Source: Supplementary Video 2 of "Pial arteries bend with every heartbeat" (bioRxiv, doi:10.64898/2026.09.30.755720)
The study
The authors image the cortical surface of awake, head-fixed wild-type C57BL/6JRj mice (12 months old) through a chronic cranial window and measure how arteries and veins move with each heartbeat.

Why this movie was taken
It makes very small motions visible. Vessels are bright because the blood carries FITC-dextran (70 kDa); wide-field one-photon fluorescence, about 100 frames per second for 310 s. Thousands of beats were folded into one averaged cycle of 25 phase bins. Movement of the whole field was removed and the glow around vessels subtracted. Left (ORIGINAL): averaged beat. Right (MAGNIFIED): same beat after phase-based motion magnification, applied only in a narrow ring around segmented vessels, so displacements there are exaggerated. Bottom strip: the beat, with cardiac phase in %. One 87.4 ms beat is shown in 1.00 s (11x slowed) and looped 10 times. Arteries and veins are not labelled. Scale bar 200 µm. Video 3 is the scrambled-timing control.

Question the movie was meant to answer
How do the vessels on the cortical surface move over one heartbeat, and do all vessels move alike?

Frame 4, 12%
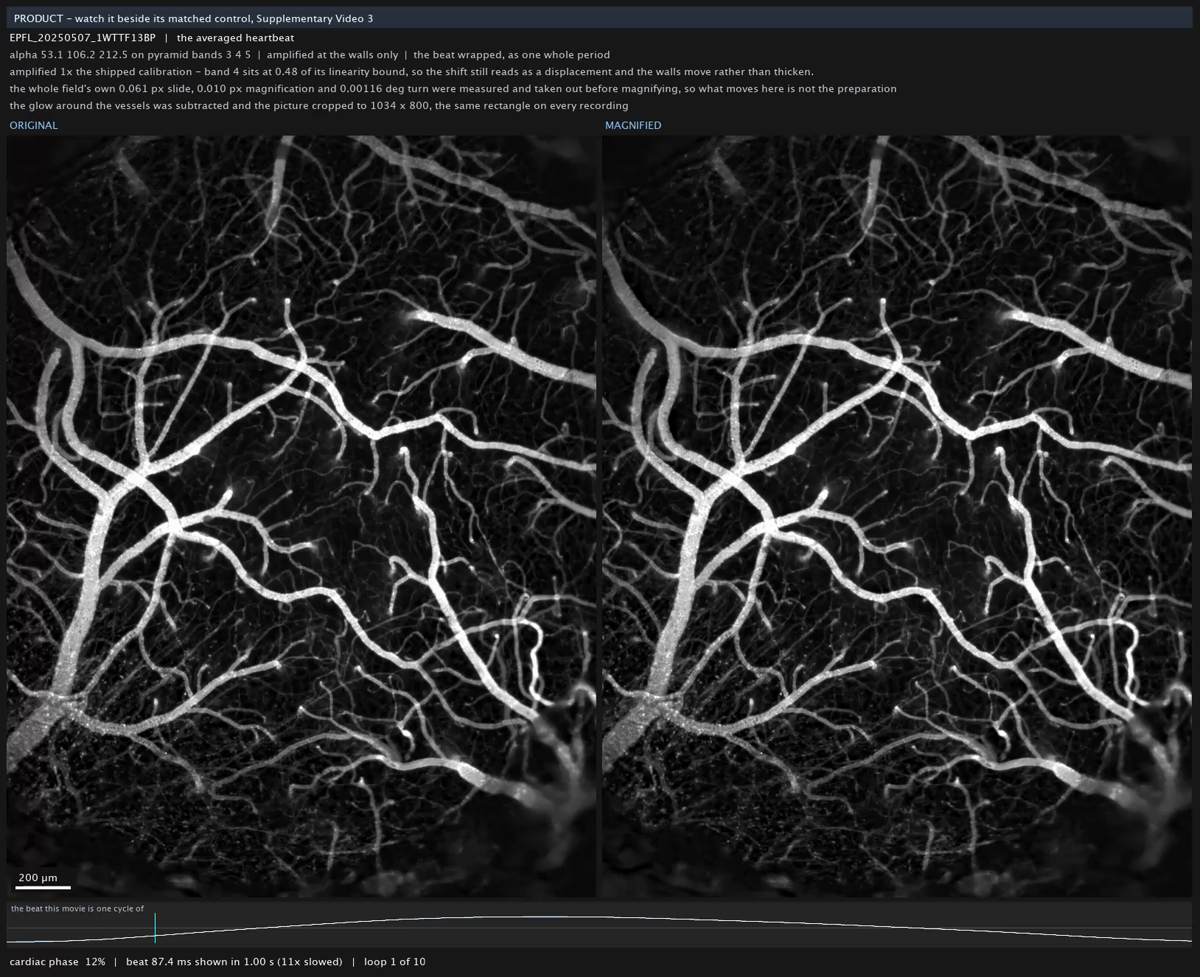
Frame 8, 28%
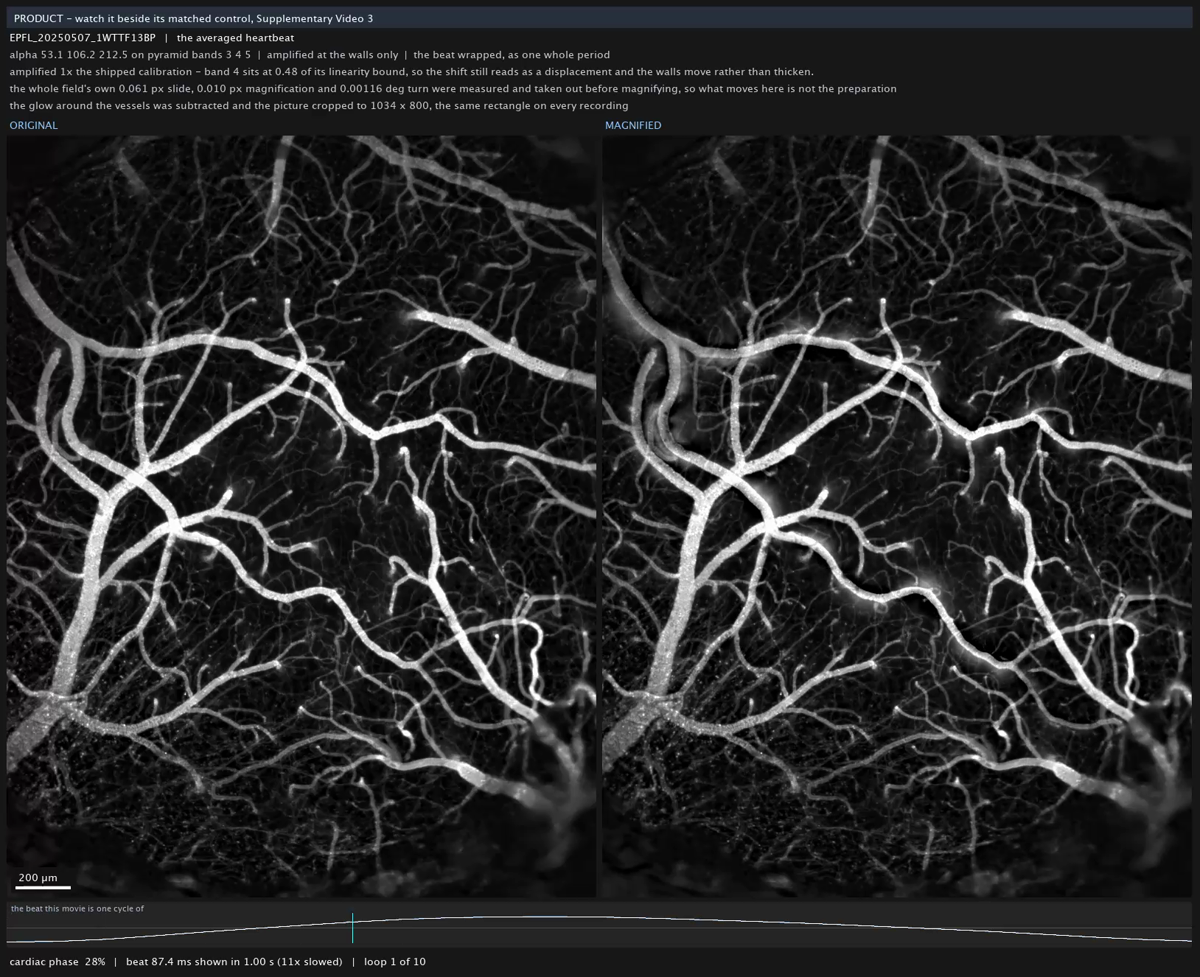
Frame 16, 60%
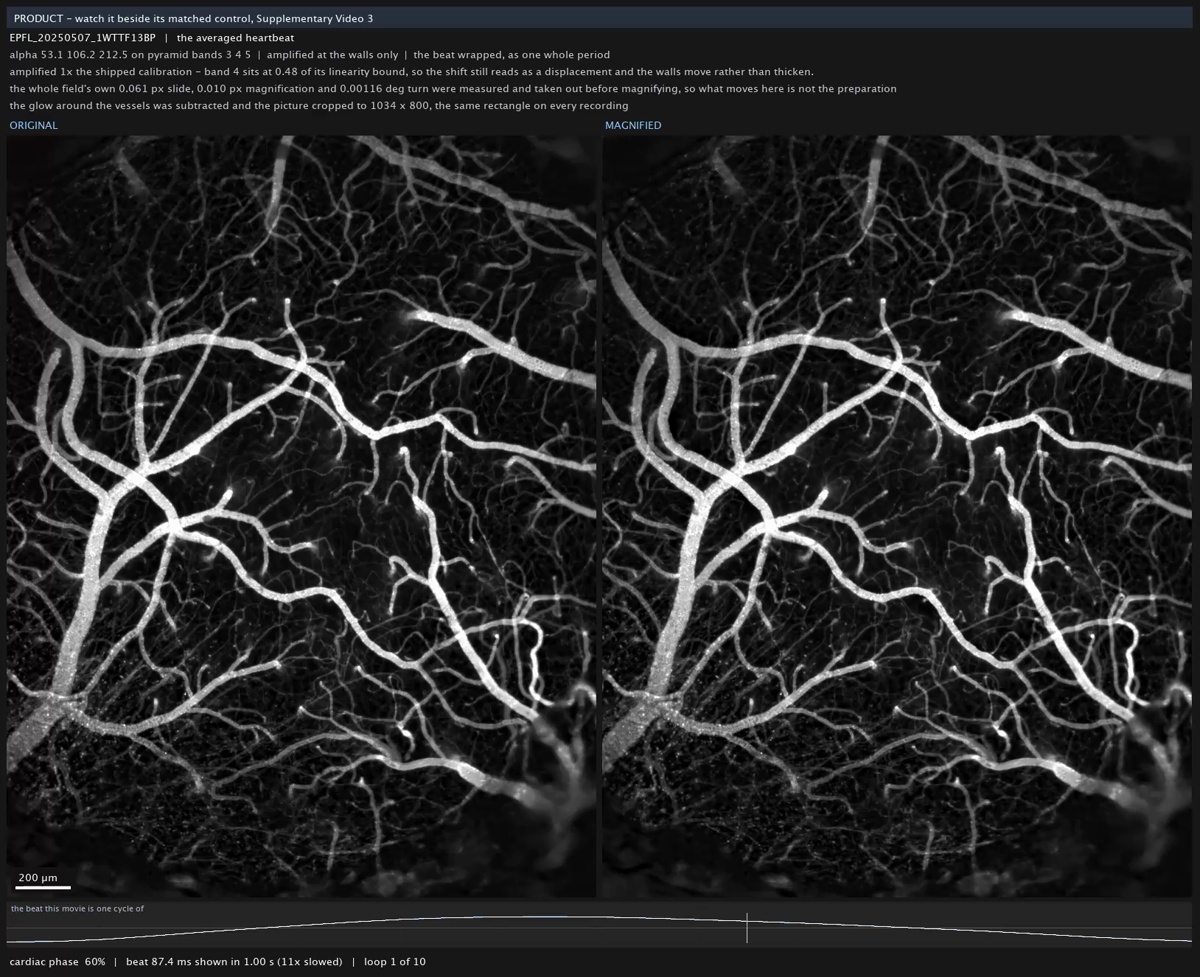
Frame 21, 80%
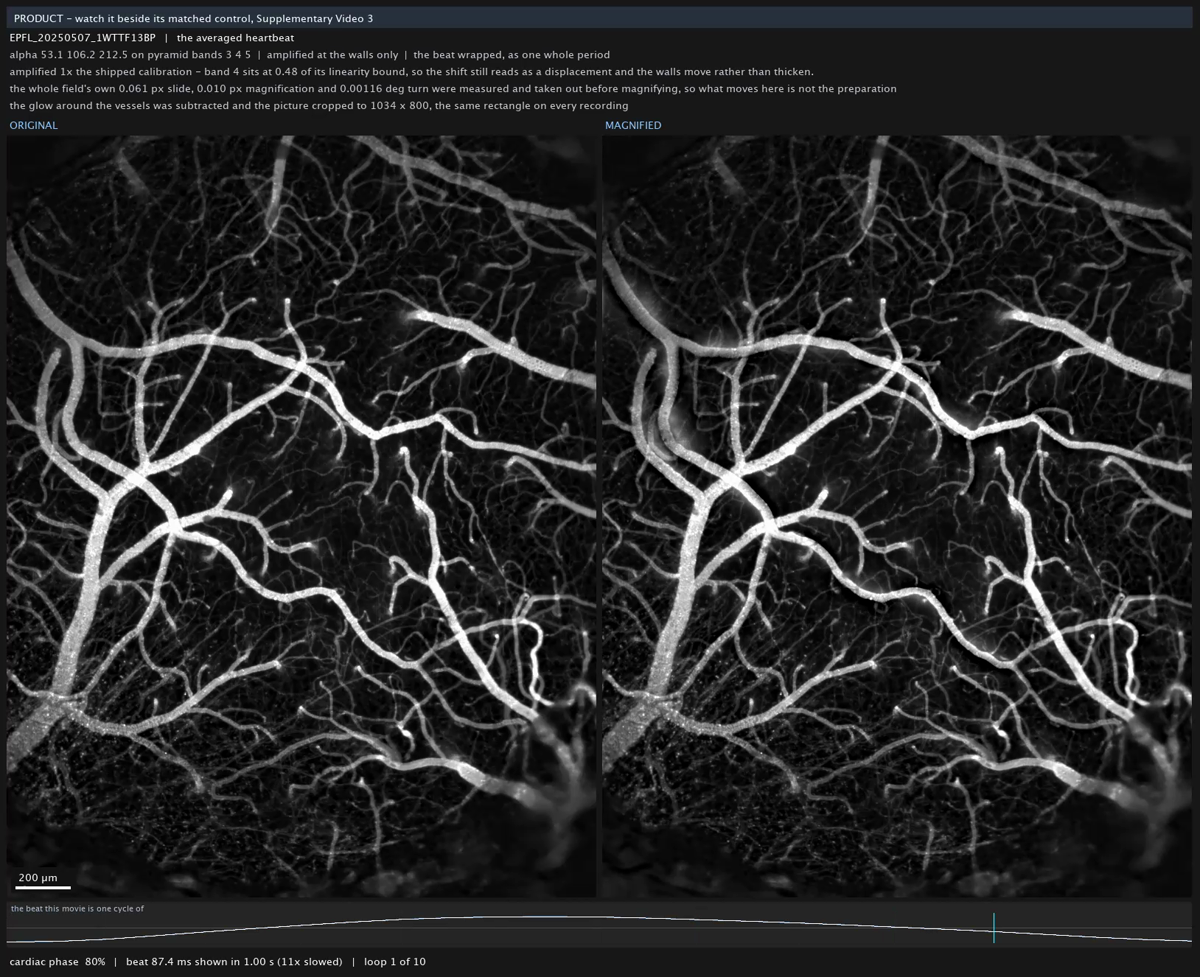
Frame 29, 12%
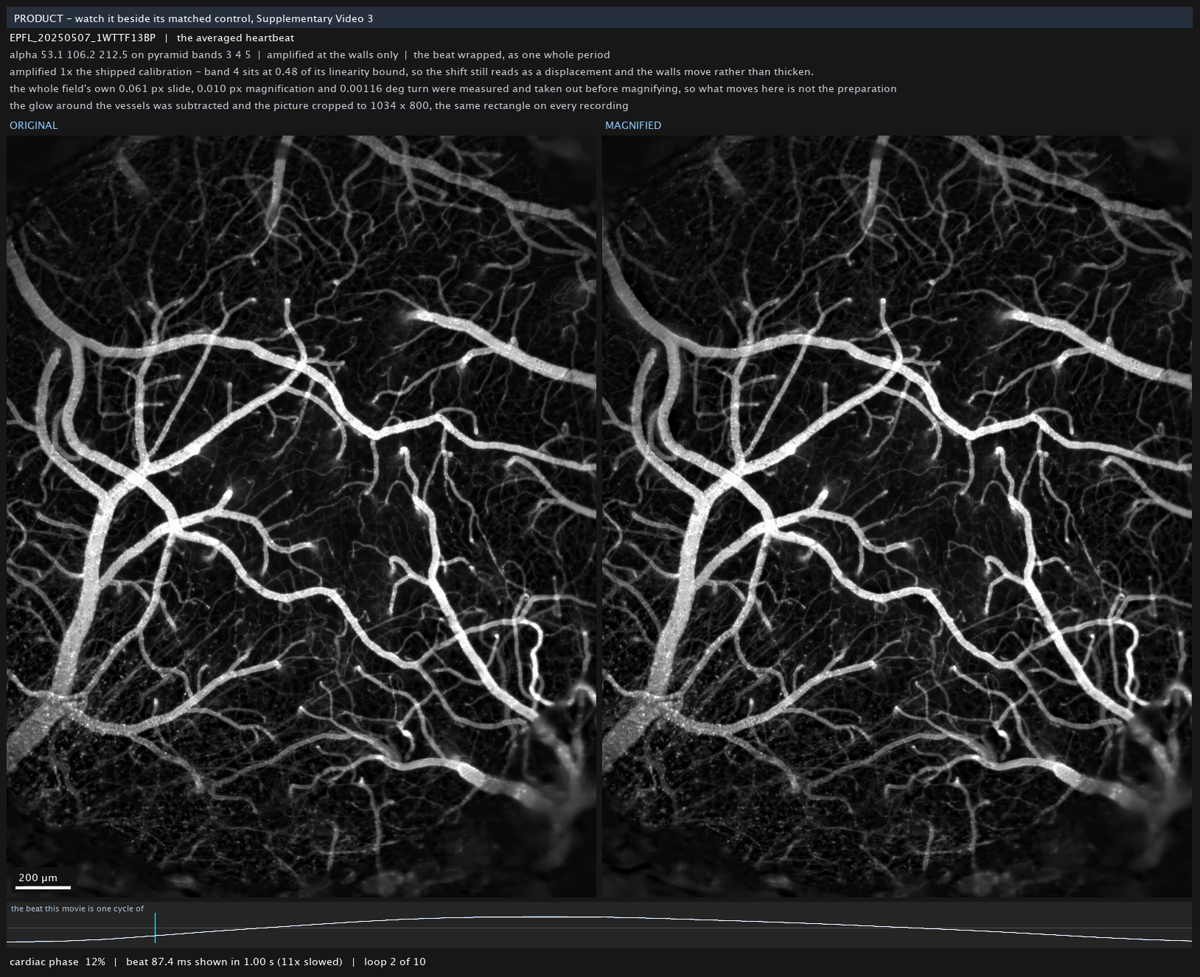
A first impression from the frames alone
Neighbouring stretches swing in opposite directions about near-still nodes. Seen: the gently curved crossing stretch moves opposite to the strong bend just upstream. Its one-sided halo at 24-32% falls almost to nothing just beyond the junction, and the pattern mirrors at 80-96%. Inference: the vessel flexes like a beam or a constrained elastic tube, with anchors such as branches, penetrating arterioles or pial attachments setting the nodes. The still points would then give a map of mechanical tethering in the living brain.

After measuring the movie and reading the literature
Brain arteries bow outward at their bends
In two arterial paths of one mouse recording, all 18 stretches that moved together with the heartbeat shifted toward the outer side of their curve, so neighbouring curves moved oppositely, and most still points between them lay near where the curve reverses; what causes this was not tested.

The first reader saw neighbouring stretches of an artery swing oppositely about near-still points, and suggested that anchors set those points. The motion is real. Without magnification the lower path changes sign eight times, with mean amplitude 0.36 µm and up to 1.5 µm at the strong bend. The same measurement gives 0.003 µm in the scrambled control and 0.02-0.03 µm in veins. At the named place the strong bend moves one way (0.88 µm), the vein-crossing stretch the other (0.38 µm), and the junction is nearly still (0.08 µm). Beyond it the artery moves again (0.26 µm), so the quiet spot is local. Almost all the motion is in one phase or its opposite. At the strong bend the magnified panel folds back within a beat and should not be read there.

What sets the nodes is not settled: pial attachments, depth, pressure and wall stretch could not be tested. Of what can be seen, shape does better than branches. In 18 of 18 moving stretches along two arterial paths of one recording, the artery shifts away from its centre of curvature at systole. Displacement correlates with signed curvature at -0.77 and -0.72 (surrogate p = 0.002 and 0.004). Thirteen of 18 nodes lie within 10 px of an inflection. Rigid slide explains at most 7% of variance, curvature 53-59%. Nodes are hardly closer to visible branches and crossings than ordinary points, and motion is not smaller near them. In another recording one artery moves outward on 2 of 2 arcs (r = -0.93 after reanalysis, -0.47 at first).

Some results go against a simple rule. Five nodes lie 17-20 px from any inflection; the node test fails in one path at heavy smoothing; 12-19% of positions have the wrong sign. The sharply curved junction hardly moves, while the gently curved crossing stretch moves half a micrometre, so local support may matter for amplitude. Veins do not follow the rule.

That the pulse lengthens or pushes on a pre-curved tube is inference. 'Flexes like a constrained elastic tube' is reasonable; 'nodes map tethering' is not supported.

The source paper already reports the alternation and unmoving nodes, gives a 620 µm bending wavelength, and says tethering was not measured. Nothing seen there relates nodes to resting curvature. The nearest other prints are flexural waves in retinal and carotid arteries, serpentine retinal arteries and a curvature plot for one retinal vein. What is left as new is the outward direction and the inflection match, in few vessels. Ten searches cannot prove absence. The authors could test all 19 arteries.

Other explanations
Discrete tethers set the nodes (the first reader's idea). For: the junction and first vein crossing are near nodes; 3 of 8 lower and 7 of 10 upper nodes lie within 25 px of a listed branch or crossing. Against: half the upper path lies within 22 px of one anyway, so nodes are hardly closer than average points (about 48 vs 50 px lower; 32 vs 35 px upper), and three lower nodes 73-130 px from any listed site lie within 4 px of an inflection. Motion is if anything larger nearer branches (r of amplitude with distance -0.19 and -0.51), the opposite of anchoring, though several branches sit at bends. One upper node 94 px from branches is also about 18 px from an inflection, so neither idea explains it. The branch list was drawn by eye and attachments are invisible. About 15% as main cause.
Intrinsic flexural wave with its own wavelength. For: in the paper the period scales with diameter (r = 0.46); lower-path motion and curvature periods differ. Against: 99% standing phase and the curvature match. About 15%.
Amplified sinuosity of the whole path rather than local curvature: equally good fit (R2 about 0.60 and 0.59); cannot be told apart, and is a variant of the same idea.
Residual field motion or rigid slide: explains 2% and 7% of variance. Under 2%.
Magnification or overlap artefact: present unmagnified, absent in control, present away from crossings. Under 3% overall, but about 40% for the small reversed lobe at s=332-348. Sharp apparent vein motion in one spot is at an artery crossing.
Helical motion: not testable in one plane.

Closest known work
Nearest: source preprint 10.64898/2026.09.30.755720 (opened). Same motion, alternation and fixed nodes. Left as new: the outward direction relative to resting curvature and the node-inflection match, in two paths plus one artery of another recording.
PMC13387277 (passages read): lateral pulsation of retinal vessels, with an exploratory curvature plot for ONE vein of one subject in which peak lateral amplitude coincides with high curvature. No alternation or node test in the passages read; the authors call generality open.
PMC10284541 (passages read): flexural pulse waves in human retinal and carotid arteries; described as a slow travelling wave, no resting-curvature rule in the passages read.
PMC3914199 (passages read): grades 'serpentine movements' of principal retinal arteries as a known fundus sign; not tied to curvature in those passages.
PMC6242982 (passages read): mouse pial artery diameter after removing rigid translation.
PMC7771676 (passages read): perivascular model with rigid arterial motion.
PMC8414815, PMC4306115 (not opened, search openings only): artery buckling under lumen pressure, the nearest mechanical precedent.

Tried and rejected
Loops as replicates: rejected, they are copies of one cycle. Reading the magnified panel at the strong bend: rejected as over-range. Rigid translation: rejected. First pass on Video 1, without bulk removal and with a kinked centre line, gave r = -0.47; redone with a smooth centre line, bulk removal and sign taken from dilatation, r = -0.93. Local curvature versus amplified sinuosity: not separable. Curvature rule in veins: not found, and +0.34 away from crossings at 0.023 µm. Proportionality of amplitude to curvature: rejected as a strict law because of the junction and crossing lobes. Upper-path amplitude versus branch distance, which I first listed in favour of tethers, actually speaks against them and is corrected here.

